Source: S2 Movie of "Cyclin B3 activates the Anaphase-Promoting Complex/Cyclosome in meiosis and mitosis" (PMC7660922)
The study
The authors ask what Cyclin B3 (CycB3), an activator of the kinase Cdk1, does in meiosis and mitosis in Drosophila, using fly genetics, eggs and embryos, biochemistry, and live imaging of cultured cells.

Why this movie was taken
It is part of a test of CycB3 in dividing cultured cells. It shows D-Mel (d.mel-2) Drosophila cells stably expressing Lamin-GFP (green; used with H2A-RFP to time nuclear envelope breakdown) and H2A-RFP (magenta; marks chromosomes), transfected with double-stranded RNA against CycB3 to deplete it by RNAi. The matching control, S1 Movie, used dsRNA against a bacterial kanamycin-resistance gene. Three panels, left to right: Lamin-GFP, H2A-RFP, merge. Spinning-disk confocal; each frame is a projection of 3 planes through the nucleus, taken every 3 min. The printed clock runs from -75 to 285 min; time 0 is probably nuclear envelope breakdown, as in the paper's analysis, but the caption does not say so. Scale bar 10 µm.

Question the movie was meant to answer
How does a cell treated with CycB3 dsRNA go through mitosis, in its timing and in the behaviour of its chromosomes and nuclear envelope?

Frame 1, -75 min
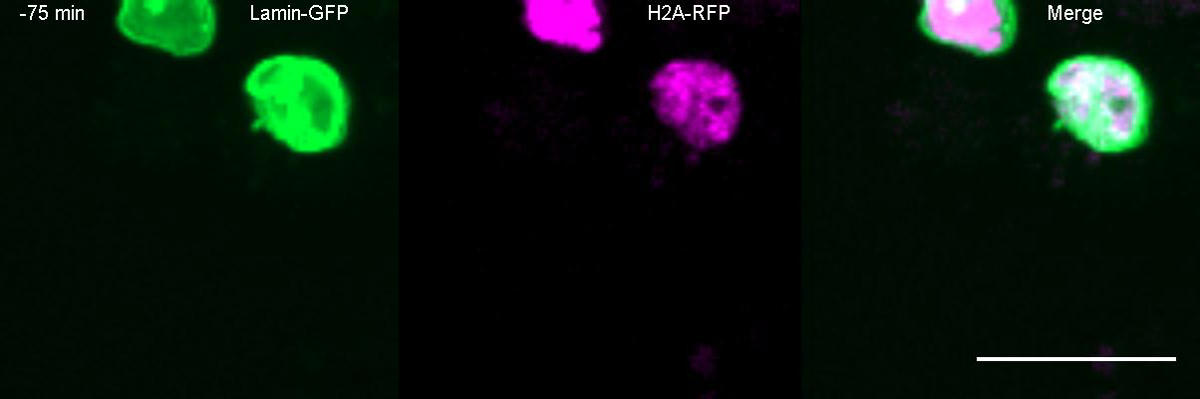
The full nucleus in view belongs to a D-Mel cell still in interphase, with an intact envelope and decondensed chromatin. Lamin-GFP forms a continuous rim around mottled H2A-RFP, and the round gap in the chromatin is probably the nucleolus. Lamin also runs across the nuclear interior and forms a small spur on one side. These are probably envelope folds, though a nucleoplasmic pool of the tagged lamin could contribute. If time 0 is envelope breakdown, this cell is probably in G2, but neither marker reports that directly. The neighbour at the field edge is also enclosed by lamin; its stronger H2A-RFP may only reflect higher expression.

In a normal division, Cdk1 bound to mitotic cyclins drives chromosome condensation and lamina disassembly. Once chromosomes are attached to the spindle, the APC/C ubiquitin ligase triggers destruction of securin and cyclins, so sister chromatids separate, Cdk1 activity falls and lamin reassembles around two nuclei. Drosophila cells have cyclins A, B and B3, and earlier work in fly embryos linked CycB3 to timely anaphase.

The RNAi asks which of these steps falters without CycB3. Lamin loss will start the clock, and H2A-RFP will show alignment and separation. Depletion itself cannot be seen here, and any delay must be judged against the control.

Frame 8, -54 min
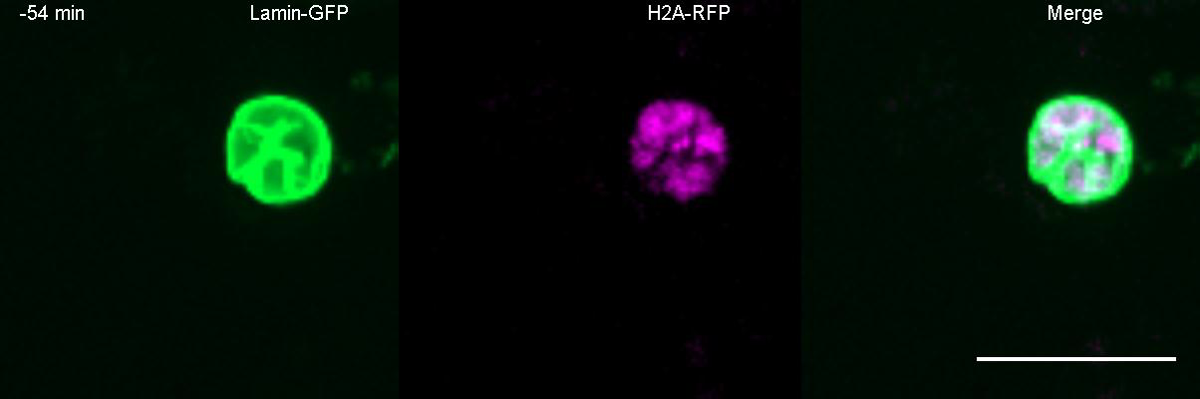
The cell is still before envelope breakdown, but its nucleus is being reshaped. Lamin-GFP keeps a continuous rim while the internal lamin sharpens into thick, branching bands, some running inward from a notch in the rim. Darker spaces now separate these bands, which favours envelope infoldings over a nucleoplasmic pool as their main source. The outline shifts from notched to angular to nearly round within minutes, so the lamina is deformable and probably pulled or pushed by the cytoskeleton. In other cells, dynein and centrosomal microtubules indent the envelope before mitosis, but neither is labelled here.

H2A-RFP is now in coarser clumps with clearer gaps, many of them along the lamin bands. This may be early condensation as Cdk1 activity rises, or chromatin displaced by the folds; no separate chromosomes are resolved. The round gap called a nucleolus is no longer distinct, which could reflect its dispersal or simply nuclear rotation. Without the control, nothing here can be attributed to CycB3 loss.

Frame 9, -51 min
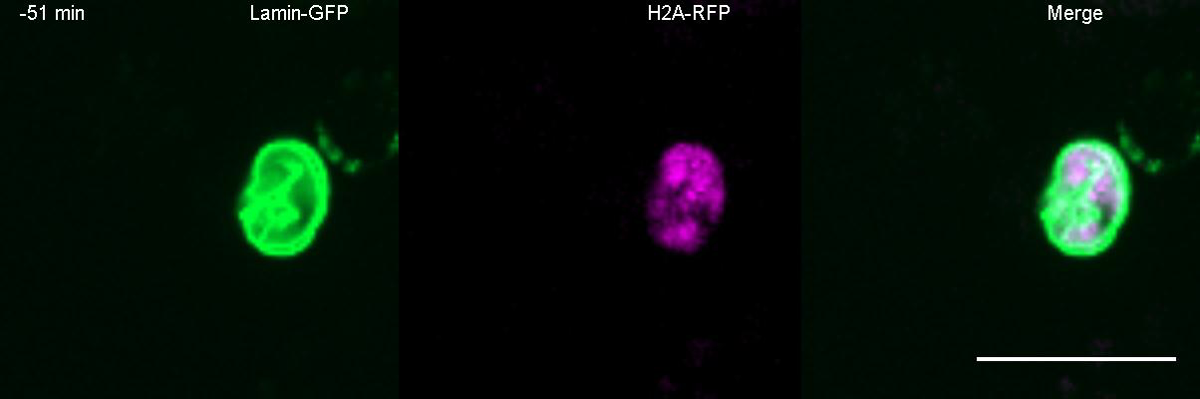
The cell is still before envelope breakdown, and its nucleus is being deformed and displaced as one body. In a single 3-min interval it moves about 2.5 µm and goes from nearly round to an oval, roughly 6 by 4.5 µm, with a dent in one flank. The Lamin-GFP rim stays unbroken, so the lamina is bending rather than disassembling. The lamin bands now crowd toward the dented flank, and one still crosses the interior, as expected if force there gathers the envelope into folds. Microtubule motors or contractile actomyosin could supply that force, but neither is labelled. A patchy lamin ring beside it does not follow this step, so drift of the whole field does not explain it; whether the nucleus moved through the cytoplasm or went with its cell cannot be told, because the cytoplasm is dark. The second contour inside the rim may be another fold, or the three projected planes failing to overlap.

H2A-RFP still lies mainly between the folds and is no more compact than before. This weakens the earlier suggestion of early condensation and favours displacement by the folds. The cell has not visibly advanced toward mitosis.

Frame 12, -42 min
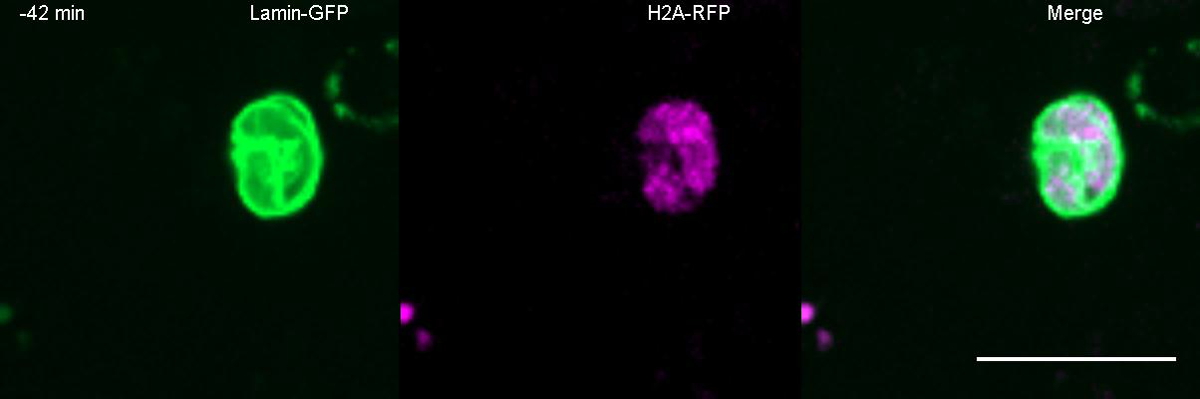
The cell is still before envelope breakdown, and its lamina is being deformed reversibly. The nucleus narrows to about 4 µm across, develops a deep notch and bulge on the already dented flank, then broadens again to about 6.5 by 5 µm, all within 9 min. Lamin-GFP stays continuous throughout, so the lamina is flexing under force that comes and goes, probably from the cytoskeleton. The folds persist through this, but their bands now meet in a branched junction beside the formerly notched flank.

H2A-RFP fills the lobes between the folds and thins at their junction, again fitting displacement rather than condensation. A patch low in both markers stays beside the rim opposite the dent. It could be the nucleolus, which would argue against its early dispersal, but no nucleolar marker confirms this.

Over this interval the patchy lamin ring beside it moves in much the same direction and by a similar amount, so the net displacement of the nucleus, about 2 µm, may be field drift or movement of neighbouring cells together rather than nuclear transport.

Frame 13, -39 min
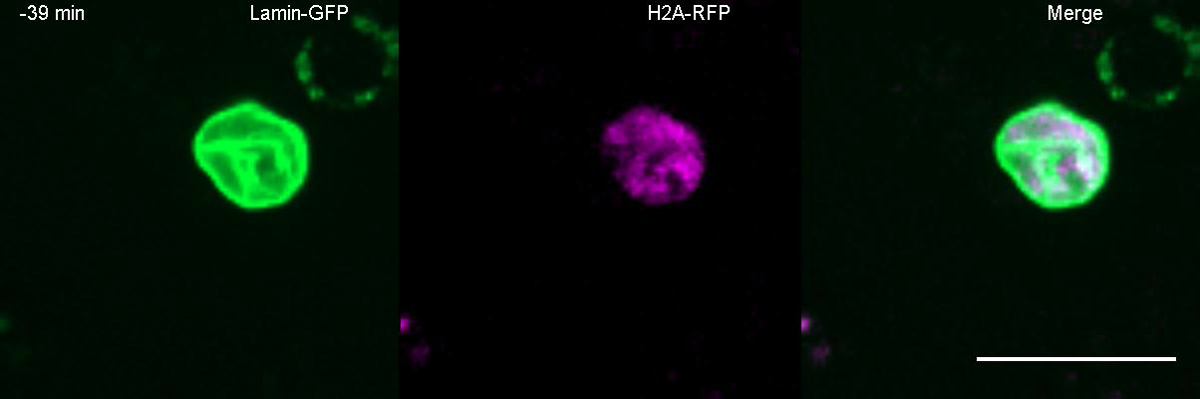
The cell is still before envelope breakdown, and its nucleus has rounded up without disassembling any lamina. In 3 min the oval of about 6.5 by 5 µm becomes a blunt-cornered shape, about 6 by 5 µm. The projected area barely changes, so this is redistribution or slight rolling of the nucleus rather than growth. The Lamin-GFP rim stays continuous. One fold still enters from the formerly dented flank, while its branches now form an arch in the interior, so the infoldings are persistent but flexible.

H2A-RFP is spread more evenly, in fine mottling with no resolved chromosomes, which gives no sign of condensation. A gap beside the rim persists and looks larger, still compatible with a nucleolus.

The adjacent ring moves alongside the nucleus, again favouring shared drift or cell movement. It is patchy for Lamin-GFP and has no detectable H2A-RFP, so it is not an intact neighbouring nucleus. It is also not the H2A-RFP-bright neighbour seen at the start, which had left the field by -66 min.

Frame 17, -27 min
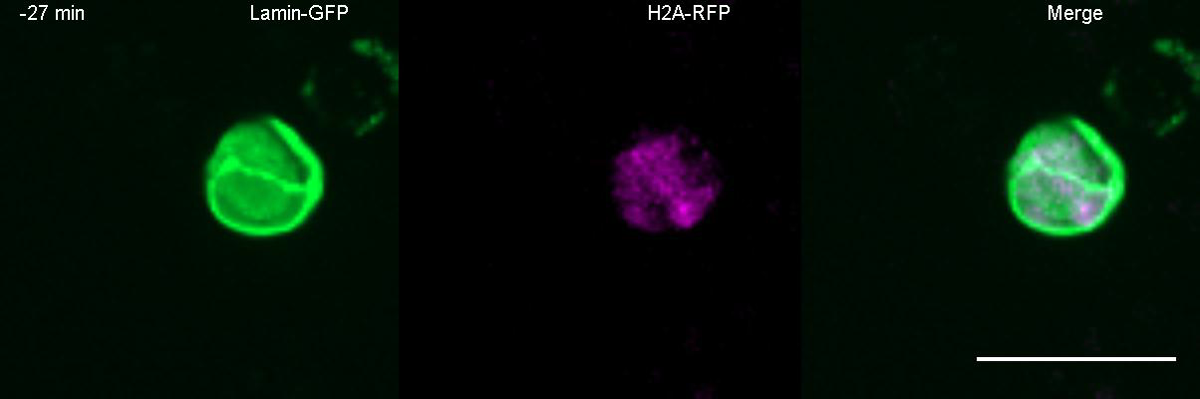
The cell is still before envelope breakdown, but its lamina has been rearranged from many infoldings into a simpler, rounder shell. The folds first multiply into near-parallel bands, then within about 6 min resolve into one that crosses the nucleus. The flank facing the patchy lamin ring carries a thick Lamin-GFP band, probably stacked or obliquely viewed envelope. The nucleus is now about 6 µm across and about 15% larger in projection, so unfolding membrane may be allowing it to round or swell, though rolling would also change the view. The folds are less stable than I suggested earlier.

With the folds cleared, a smooth Lamin-GFP haze is easier to see between the remaining fold and the rim. It is no brighter than the spaces between folds were before, so it is not evidence that rising Cdk1 activity has begun to release lamin. It could be a standing nucleoplasmic pool of the tagged lamin, or lamina seen face-on. The rim is still largely continuous, although thinner and blurred in one stretch.

H2A-RFP is dimmer, as if the imaged planes now cut the nucleus differently, and remains finely mottled with one brighter clump near the rim. Condensation is not evident, and the nucleolus-like gap is no longer distinct.

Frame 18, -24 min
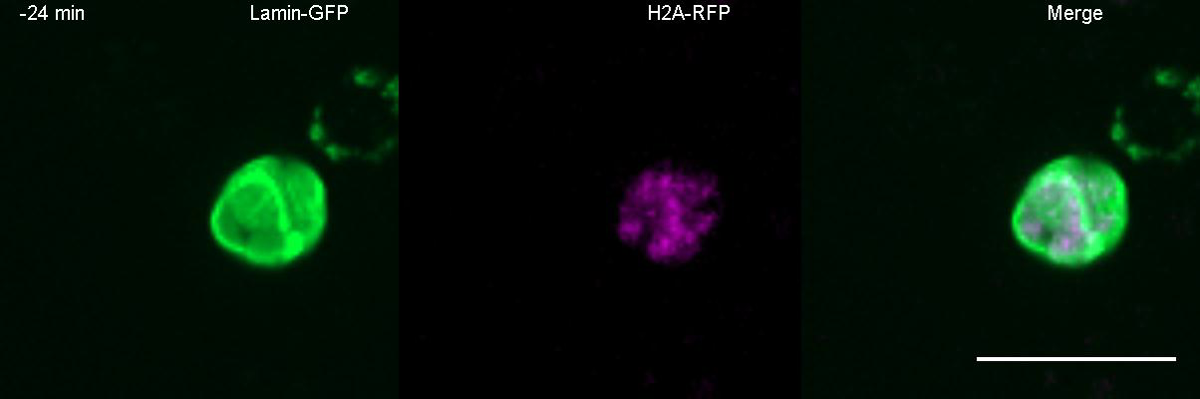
The cell is still before envelope breakdown, and the main change is that its nucleus appears to have turned by about 50–60° in 3 min. The lamin fold that crossed the nucleus now runs steeply along one side. The brightest H2A-RFP clump and the thickened Lamin-GFP stretch seem to have turned in the same sense, although some remodelling or out-of-plane rolling is also likely. In other cells, dynein pulling along microtubules can rotate nuclei, but microtubules are not labelled here. The patchy lamin ring moves as far as the nucleus and in the same direction, so the translation is again probably shared drift.

The Lamin-GFP rim remains essentially continuous, while the interior haze lies on both sides of the fold at much the same level as before. That fits a standing nucleoplasmic pool or tilted lamina seen face-on, rather than a fresh release. H2A-RFP looks slightly coarser, with clearer gaps between clumps. That fits the start of condensation, but the turned nucleus gives a different view, so one frame cannot settle it.

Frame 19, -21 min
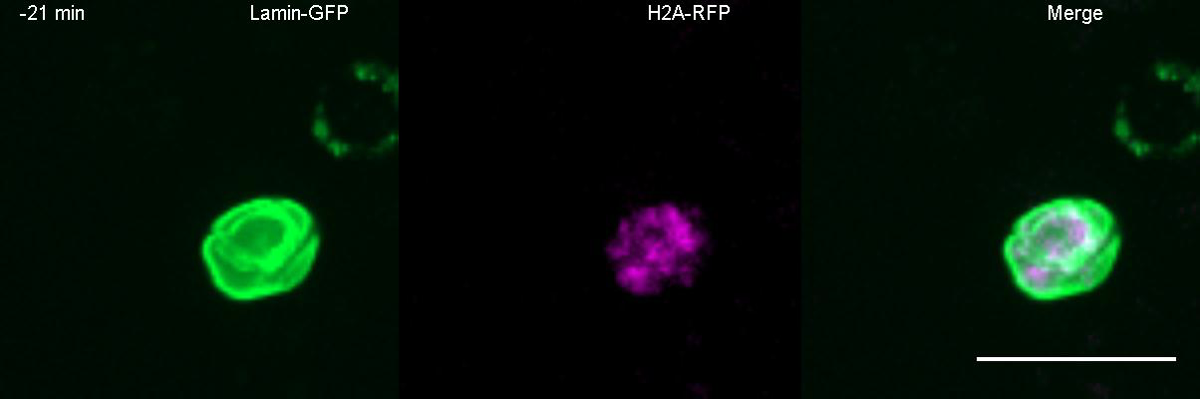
The cell is still before envelope breakdown, and its nucleus has moved about 2 µm in 3 min while its lamina folded inward again. The patchy lamin ring hardly moved, so shared drift cannot explain this step. The nucleus moved on its own or with its cell, probably driven by the cytoskeleton, although rolling of a loosely attached cell is also possible.

The single steep fold has given way to a nested inner Lamin-GFP loop, with notches on two opposite flanks where the rim turns inward. Deep infolding under compression would produce this, and the nucleus has indeed flattened slightly, to about 6 by 5 µm. The simpler shell at -27 min was therefore transient, not a lasting unfolding. The outer rim stays sharp, with no sign of disassembly.

H2A-RFP again looks clumpy, with bright patches just inside the loop and one near the rim. Coarse texture across two frames modestly supports early condensation, but crowding by folds remains possible, and no separate chromosomes are resolved.

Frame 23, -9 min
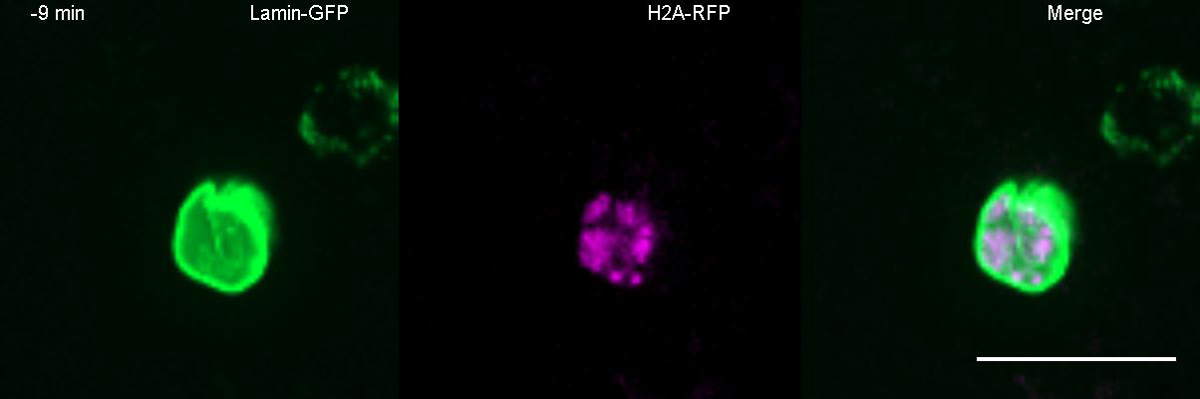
The chromosomes are now condensing inside a closed envelope, so the cell has probably entered prophase. Until -15 min H2A-RFP stays a connected mottle; by -12 min it separates into bright clumps, and by -9 min these are distinct bodies with dark gaps, several just beneath the lamina. The clumps are also compact away from the folds, so displacement alone, which I favoured earlier, no longer explains them. Rising Cdk1 activity probably drives this through condensin, presumably with cyclins A and B; if CycB3 is well depleted, condensation can begin without normal CycB3 levels.

The lamina still flexes as this happens: the nucleus rounds, elongates, becomes lobed, then rounds again with a deep cleft in one flank. In other cells, centrosomal microtubules and dynein make such clefts, but neither is labelled. Lamin-GFP remains a nearly continuous shell, so disassembly lags condensation. The interior haze looks more even but has not brightened, so it gives no sign that lamin is being released faster than before.

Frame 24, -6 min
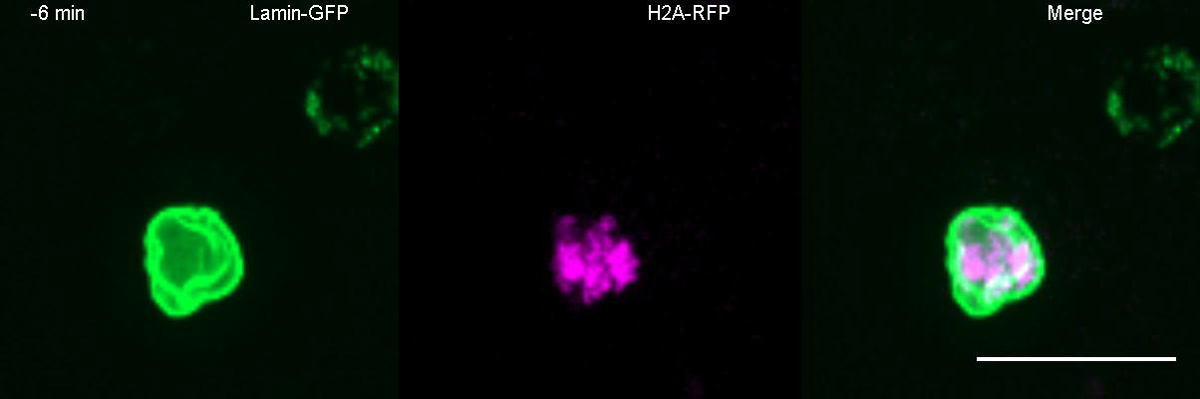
Prophase is advancing: the chromosomes are compacting further and gathering together while the envelope stays closed. The separate H2A-RFP bodies, several of which lay just under the lamina at -9 min, have become brighter, larger masses crowded toward the middle and one side. They leave a chromatin-poor pocket beside one flank and an almost empty lobe on another. Mitotic kinases probably loosen chromatin from the lamina as condensin compacts it, although infolding or rolling of the nucleus could also bunch the chromosomes in projection.

The lamina is wrinkling rather than dissolving. The deep cleft has gone, replaced by nested Lamin-GFP contours beneath a continuous, angular rim, with little change in nuclear size. The haze fills the chromatin-poor pocket fairly evenly but not the surrounding cytoplasm, so any nucleoplasmic lamin is still held inside a sealed nucleus. It is not brighter than before, so this pool need not be newly released. The nucleus moves about 2 µm while the patchy ring shifts differently, so shared drift does not explain it.

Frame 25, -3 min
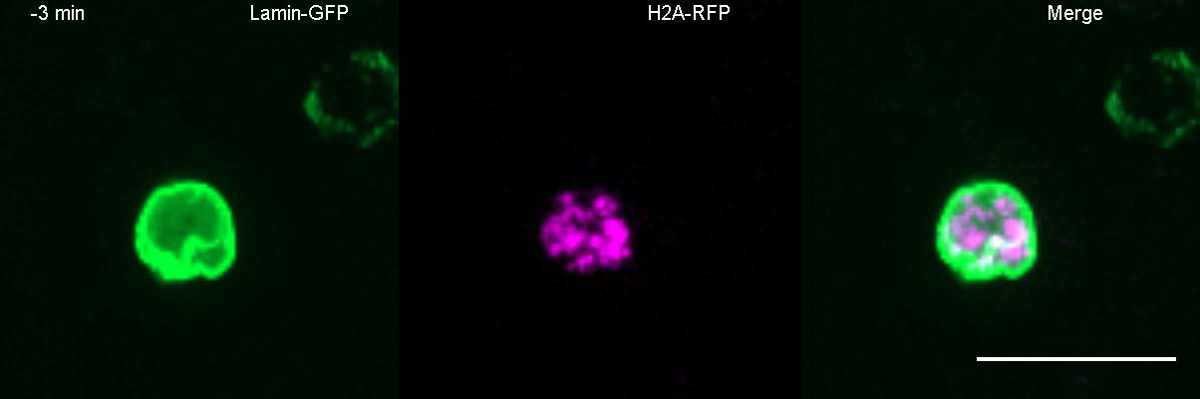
The cell is in late prophase: its chromosomes are condensed into separate bodies, and its envelope is still closed. The bunched H2A-RFP masses have spread back into distinct clumps, many just inside the rim, around a chromatin-poor centre. This weakens my suggestion that the crowding at -6 min meant release from the lamina; folding or rolling of the nucleus probably caused it.

The nucleus rounds to about 5.3 µm across, and most nested lamin contours give way to a smooth shell with one deep infolding. That infolding, beside a thick Lamin-GFP band, pinches off a small lobe containing chromatin. In other cells, centrosomal microtubules and dynein indent the envelope this way just before breakdown, but neither is labelled here.

The interior Lamin-GFP haze is smooth between the chromosomes but somewhat dimmer than at -9 min. That argues against a growing pool of released lamin before breakdown; less face-on lamina in the projection, or slight early leakage, could lower it. The rim stays continuous and the cytoplasm essentially dark, so breakdown has not visibly begun.

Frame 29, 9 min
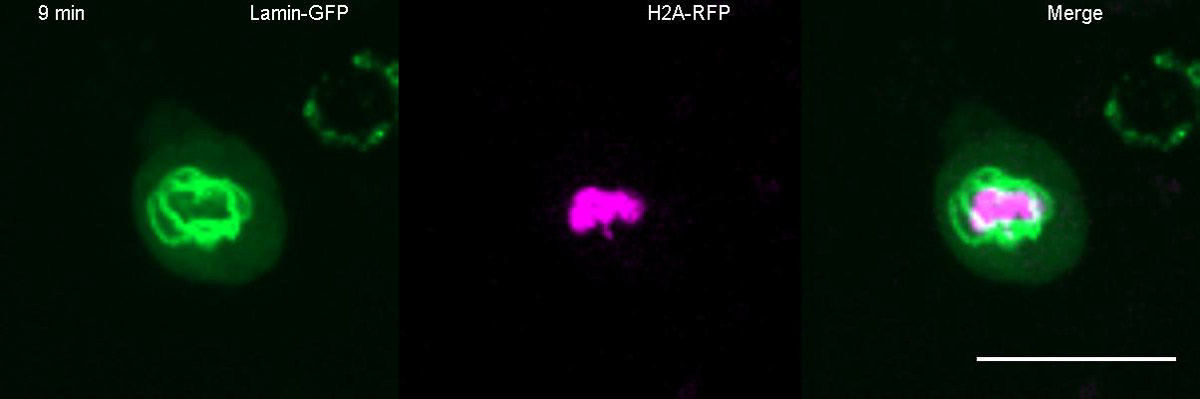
The cell has entered mitosis: its nuclear barrier opens at 0 min, and its chromosomes then gather into a compact mass. Soluble Lamin-GFP first appears faintly throughout the cytoplasm at 0 min and strengthens by 9 min, while the haze inside the nucleus fades. This confirms a releasable nucleoplasmic lamin pool and supports time 0 as envelope breakdown. Cdk1 and Polo probably open the nuclear pores, and continued lamin phosphorylation would feed the cytoplasmic pool.

Much of the lamina outlasts this leak, crumpling by 9 min into nested loops around the chromosomes. Other Drosophila cells also keep envelope remnants around the spindle, so this persistence is not by itself a CycB3 defect.

H2A-RFP bodies lie in two groups at 0 min, condense into thick masses by 3 min and merge by 6 min. By 9 min they form a bar about 4 by 2 µm with one small projection. Spindle microtubules, unlabelled here, are probably congressing them, though a finished metaphase plate is not established. If depletion worked, entry does not require normal CycB3 levels.

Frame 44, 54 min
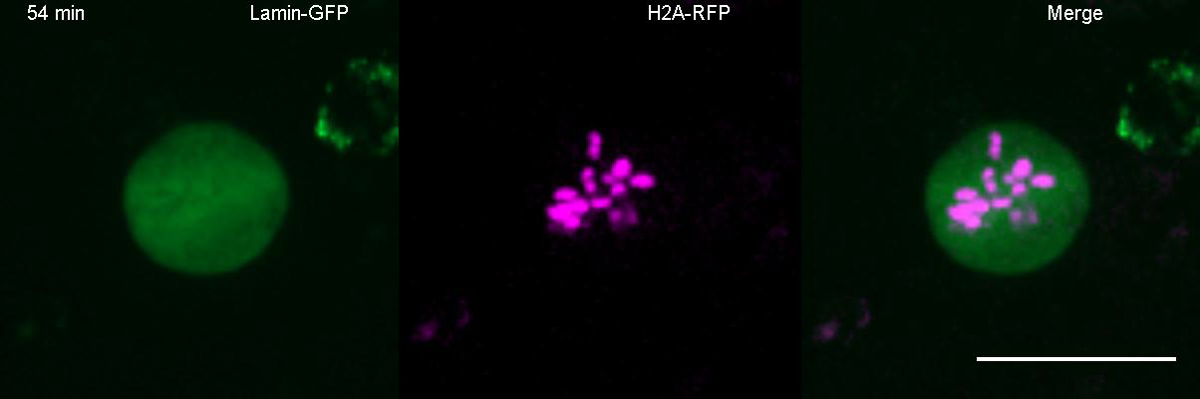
The cell is still in mitosis 54 min after envelope breakdown, with condensed chromosomes and no anaphase. That is only starting to be late: the control cell in S1 Movie parts its sisters at 51 min. The sharper difference is in the chromosomes. The lamina remnants fragment by 15 min and are gone by about 24 min, leaving Lamin-GFP spread through a rounded cell. With no lamin reassembling, Cdk1 activity has probably stayed high.

The compact H2A-RFP mass does not last as a plate. Arms project from it by 24 min, and by 33–39 min it opens into separate short rods. These keep shifting and by 54 min are scattered over about 6 µm, some well away from the rest, whereas the control's chromosomes stay in one mass. They do not form two opposing sets, so this is not segregation. Prolonged condensin activity could explain the stubby shape. Poor kinetochore attachment or sisters coming apart under spindle pulling could explain the scatter, but spindle and centromeres are unlabelled. In worm embryos CycB3 also contributes to congression (PMC2991249), so this could be a direct effect.

Unaligned chromosomes would keep the spindle checkpoint active, so nothing yet separates that from a direct APC/C defect.

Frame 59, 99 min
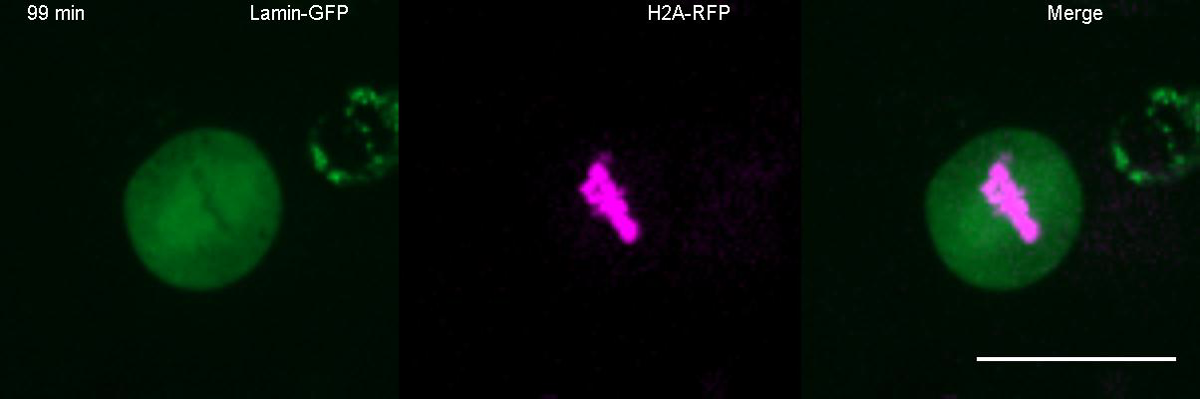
The cell is still arrested in mitosis, but its chromosomes have now congressed, so a working bipolar spindle is probably present. By 63 min most of the scattered H2A-RFP rods have gathered into a bar, with a few left on either side. The last clear outliers, a pair about 3.5 µm away near the cell edge, turn back: at 78 min they are about 2.6 µm from the plate, and by 81 min they are no longer separate and a new lobe projects from the plate's near side. They probably joined the plate, perhaps from a spindle pole. By 99 min the bar is straighter and tighter, nearly 5 µm long, and diffuse Lamin-GFP is excluded from it.

This recovery weakens my suggestion that sisters had come apart, since single chromatids rarely hold a tidy plate; slow or unstable attachment now fits better. Laggards could have kept the spindle checkpoint active until about 80 min. The alignment without anaphase since then hints at an APC/C activation defect, though undetected attachment errors remain possible. No lamin is reassembling, consistent with high Cdk1 activity.

